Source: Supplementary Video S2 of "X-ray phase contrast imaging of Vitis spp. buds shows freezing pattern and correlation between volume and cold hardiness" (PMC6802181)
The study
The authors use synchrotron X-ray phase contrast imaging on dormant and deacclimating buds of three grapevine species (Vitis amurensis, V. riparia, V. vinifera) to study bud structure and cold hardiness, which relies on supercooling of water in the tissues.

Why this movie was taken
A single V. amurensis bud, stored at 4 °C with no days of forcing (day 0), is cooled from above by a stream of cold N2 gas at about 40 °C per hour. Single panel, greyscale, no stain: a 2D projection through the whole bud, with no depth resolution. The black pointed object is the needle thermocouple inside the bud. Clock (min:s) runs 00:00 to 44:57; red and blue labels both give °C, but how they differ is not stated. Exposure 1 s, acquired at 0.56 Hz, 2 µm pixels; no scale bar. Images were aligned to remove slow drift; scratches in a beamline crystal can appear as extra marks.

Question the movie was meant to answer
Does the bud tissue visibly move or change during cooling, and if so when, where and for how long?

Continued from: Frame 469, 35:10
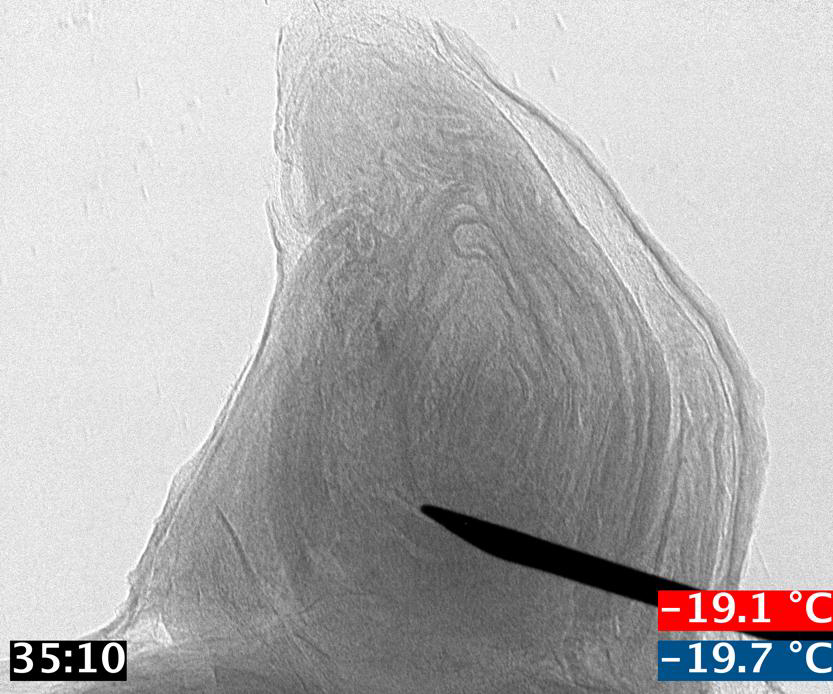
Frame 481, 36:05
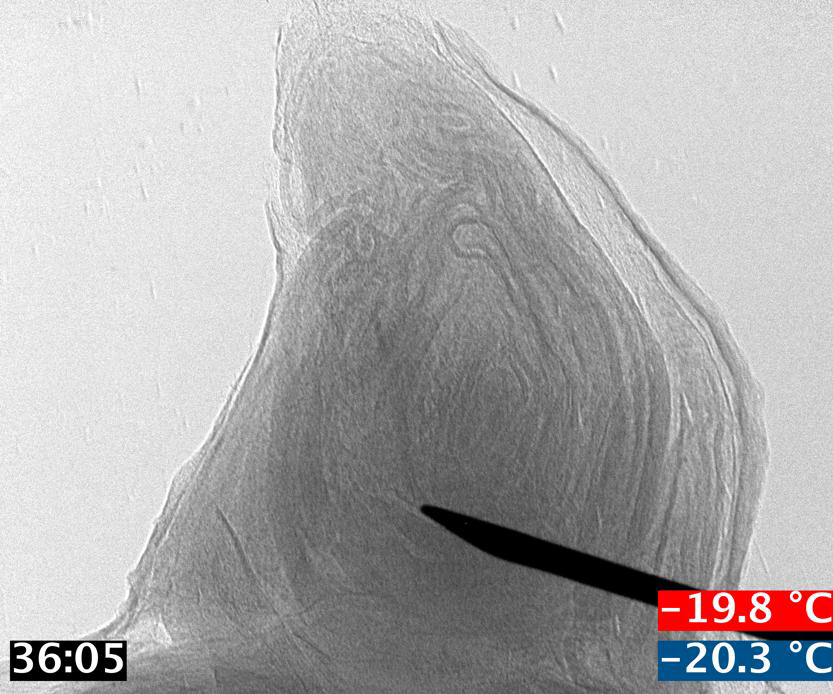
The bud's expansion is still travelling outward, although no second abrupt release of heat occurs near the needle. The nested primordia around the needle have come to rest, but the tip is lifted by a further 0.3% or so of the bud's height in 55 s, faster than in the minute before. The lobe opposite the needle and the loose scale beside it also creep outward. Either ice is now growing in the upper folds and scales, or those outer layers are yielding late to a core that has already swollen; the frames cannot separate these.

The measured temperature falls from −19.1 to −19.8 °C, while its excess over the presumed no-freezing course stays almost level, at 0.6 then 0.5 °C. The burst's heat had been fading with a time constant of under a minute, which would have left almost no excess by now, so a weak heat source probably persists. Ice growing at the expense of the remaining concentrated sap would suffice: under 1% of the local water per minute. A small error in the reference course could look the same.

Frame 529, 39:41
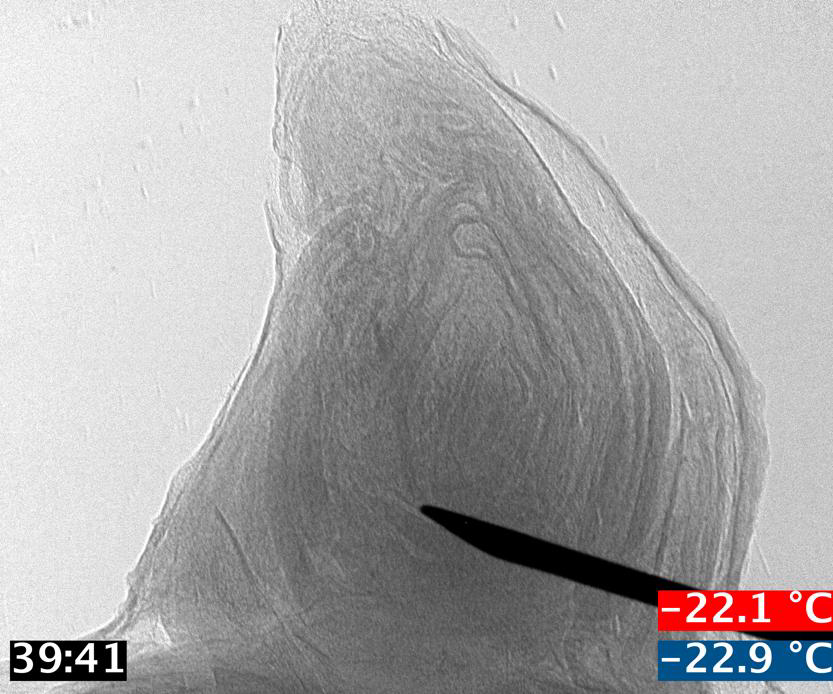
The bud freezes a second time at 39:14, releasing much less heat than before. The measured temperature jumps from −22.3 to −21.0 °C while the reference course keeps falling, so the excess rises from 0.2 to 1.6 °C. That represents nearly 2% of the local water turning to ice, or more if the source lay away from the needle. Some water therefore stayed liquid through the first burst, probably behind a barrier or in a separate organ.

Until then the core lay still while the tip kept rising slowly and the excess faded from 0.5 to 0.2 °C. From 39:14 the scale on the needle's flank steps outward by about 0.1% of the bud's width within 40 s, reopening part of the gap the core had narrowed. The tip rises further and begins to lean toward that flank. The core does not expand again.

In grape buds, freezing of extracellular water usually precedes a low-temperature exotherm from supercooled water inside cells [PMC13280931]. This order alone might suggest that only now a primordium froze, but the first burst expanded the core and this one moves the periphery. The new ice is therefore more likely in scales, base or a lesser shoot primordium, although a projection cannot locate it.

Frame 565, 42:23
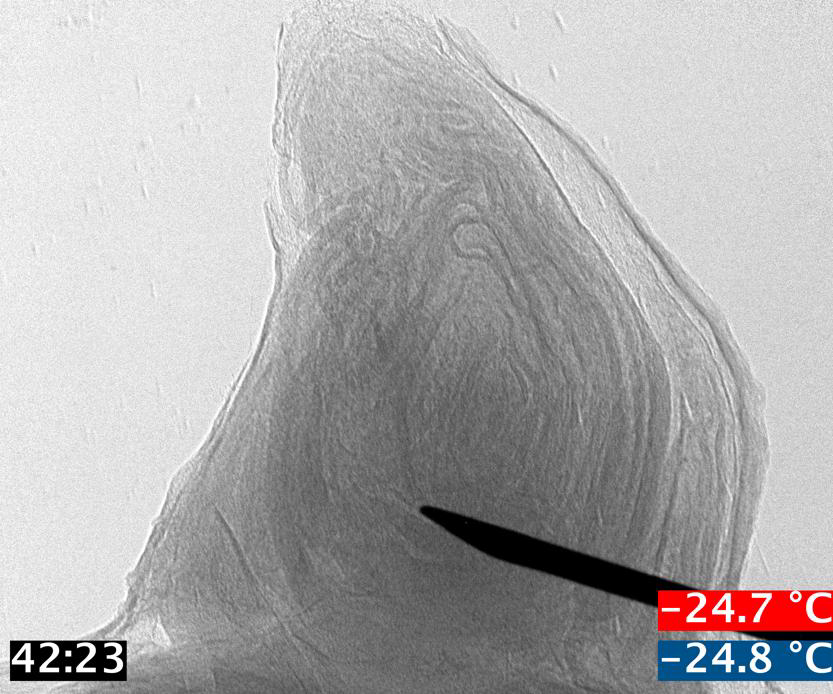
The bud's second release of heat is brief and already over, but the tissue goes on moving for longer. The measured temperature's excess over the presumed no-freezing course drops from 0.8 to 0.2 °C by 40:08, then stays level and ends at 0.1 °C. The remaining excess is no larger than before this event, so it may be only a small error in the reference course; this weakens the case for slow, continuing freezing.

The tip rises and leans toward the needle's flank, while the base and scale on the opposite flank creep outward; most of the tip's lean is done by about 41:10. The bud gains roughly 0.3% in height. The core does not swell again and, with the needle, settles slightly back toward the base. A small volume freezing in the outer tissues or base would fit, as would outer layers slowly relaxing after the core's earlier expansion.

A grape bud holds primary, secondary and tertiary shoot primordia [PMC4578006], so a small one may have frozen here and others could still be supercooled. The movement does not show which.

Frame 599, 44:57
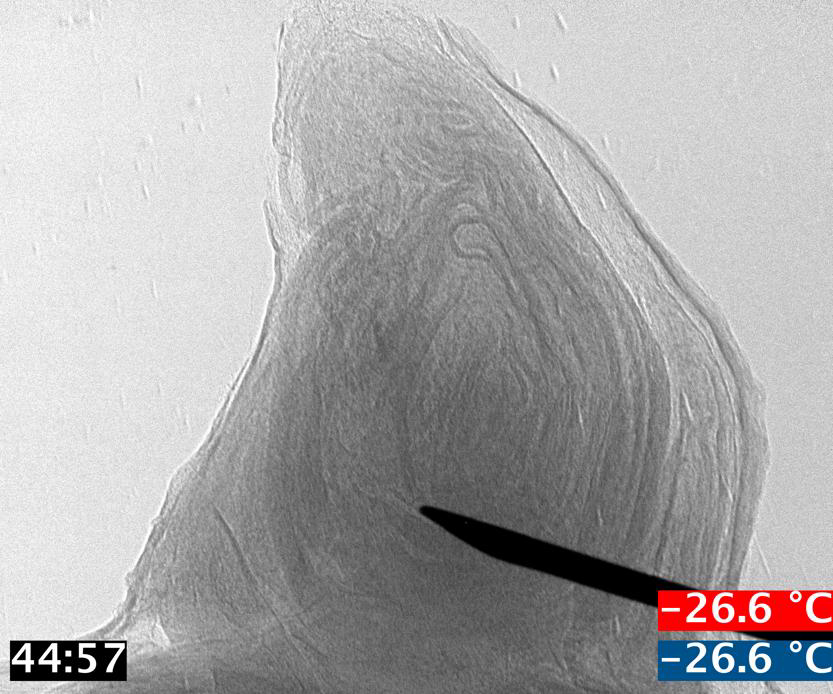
The bud ends the run without detectable further release of heat, but its outer parts are still spreading slowly. The measured temperature falls from −24.7 to −26.6 °C at about 44 °C per hour, and its excess over the presumed no-freezing course never tops 0.2 °C and ends at zero. Freezing near the needle has therefore stopped or become too weak to detect, although a reference course fitted to the end of the run would agree there anyway. The remaining liquid may be concentrated sap and water bound to walls and proteins, or a still supercooled primordium.

The nested primordia stay in place, while the tip rises a little more and the base and scale opposite the needle creep outward, by about 0.1% of the bud's size. Across the whole run, the bud stayed almost still while supercooling, swelled outward from its core with the first, large freezing event, and shifted mainly at its periphery after the second. It ends about 2% taller and 1.3% wider than just before freezing. The core kept that expanded shape instead of shrinking, which argues against extensive water loss to ice outside it, but structure alone cannot reveal which parts survived.

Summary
A dormant grape bud folds its shoot primordia inside scales, and they survive winter by keeping their water liquid below its melting point. This bud cooled at about 43 °C per hour with almost no tissue response, passing 0 °C between 06:54 and 07:53 and supercooling to −17.5 °C at 32:06. At 32:10 water near the needle froze: the measured temperature jumped to −9.4 °C, about 8 °C above the presumed no-freezing course. In the same frame the core began to expand, and the displacement spread outward to the folds, scales and tip over several minutes. A much smaller heat release followed at 39:14, near −22 °C, so some water had stayed liquid through the first; this time the needle-flank scale, tip and base moved while the core did not swell again. The first event is therefore probably the freezing of the core's primordia, and the second that of a smaller peripheral or separate compartment, but these projections cannot locate ice. The run ended at −26.6 °C without further detectable heat release.

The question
Yes. The tissue moves, and the movement starts with the first freezing, to within one frame of about 5 s. Frames 00:00 to 32:06 show the layers in place, apart from a slow shortening of about 0.25%. At 32:10 the primordia just above the needle shift first; the deep core nearly stops within a minute, the folds above it take about three, and the tip rises fastest between 35:10 and 36:05. Slow movement of the tip follows. A second, smaller movement starts with the heat release at 39:14, in the needle-flank scale and tip, and the opposite flank is still creeping outward at 44:57. By then the bud is about 2% taller and 1.3% wider than before freezing. In the study's two other cooled buds, outward displacement also sets in around the time of heat release, much larger in one and much smaller in the other. One bud without depth information or an unfrozen control limits the answer.

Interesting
1. The bud released heat twice, about 5 °C apart, and the two events moved different tissues: the core in the first, the periphery in the second. This suggests separate water compartments, divided by a barrier or by organ. I am confident of two events, less sure of their sources. Infrared thermography of sectioned buds, with viability staining after stopping between events, could assign them.

2. Near the needle, no freezing was detected until about −17.5 °C, despite the wound. In other grape buds, water outside the primordia often freezes several degrees warmer. The bud may lack effective ice nuclei or hold little free water there, or fast cooling may have allowed too little time; my confidence is moderate. Seeding with ice-nucleating bacteria and slower cooling would test this.

3. The movement was outward from the core and reached the tip minutes later, after most of the heat had faded. Water expands by about 9% on freezing, so swelling of 1 to 2% in each direction is plausible for ice forming in place; I am fairly confident of the expansion, less of its cause. The delay could mean ice advancing organ by organ, or outer layers yielding late to a swollen core. Tomography during a held temperature, without a needle and with an unfrozen control, would separate these.

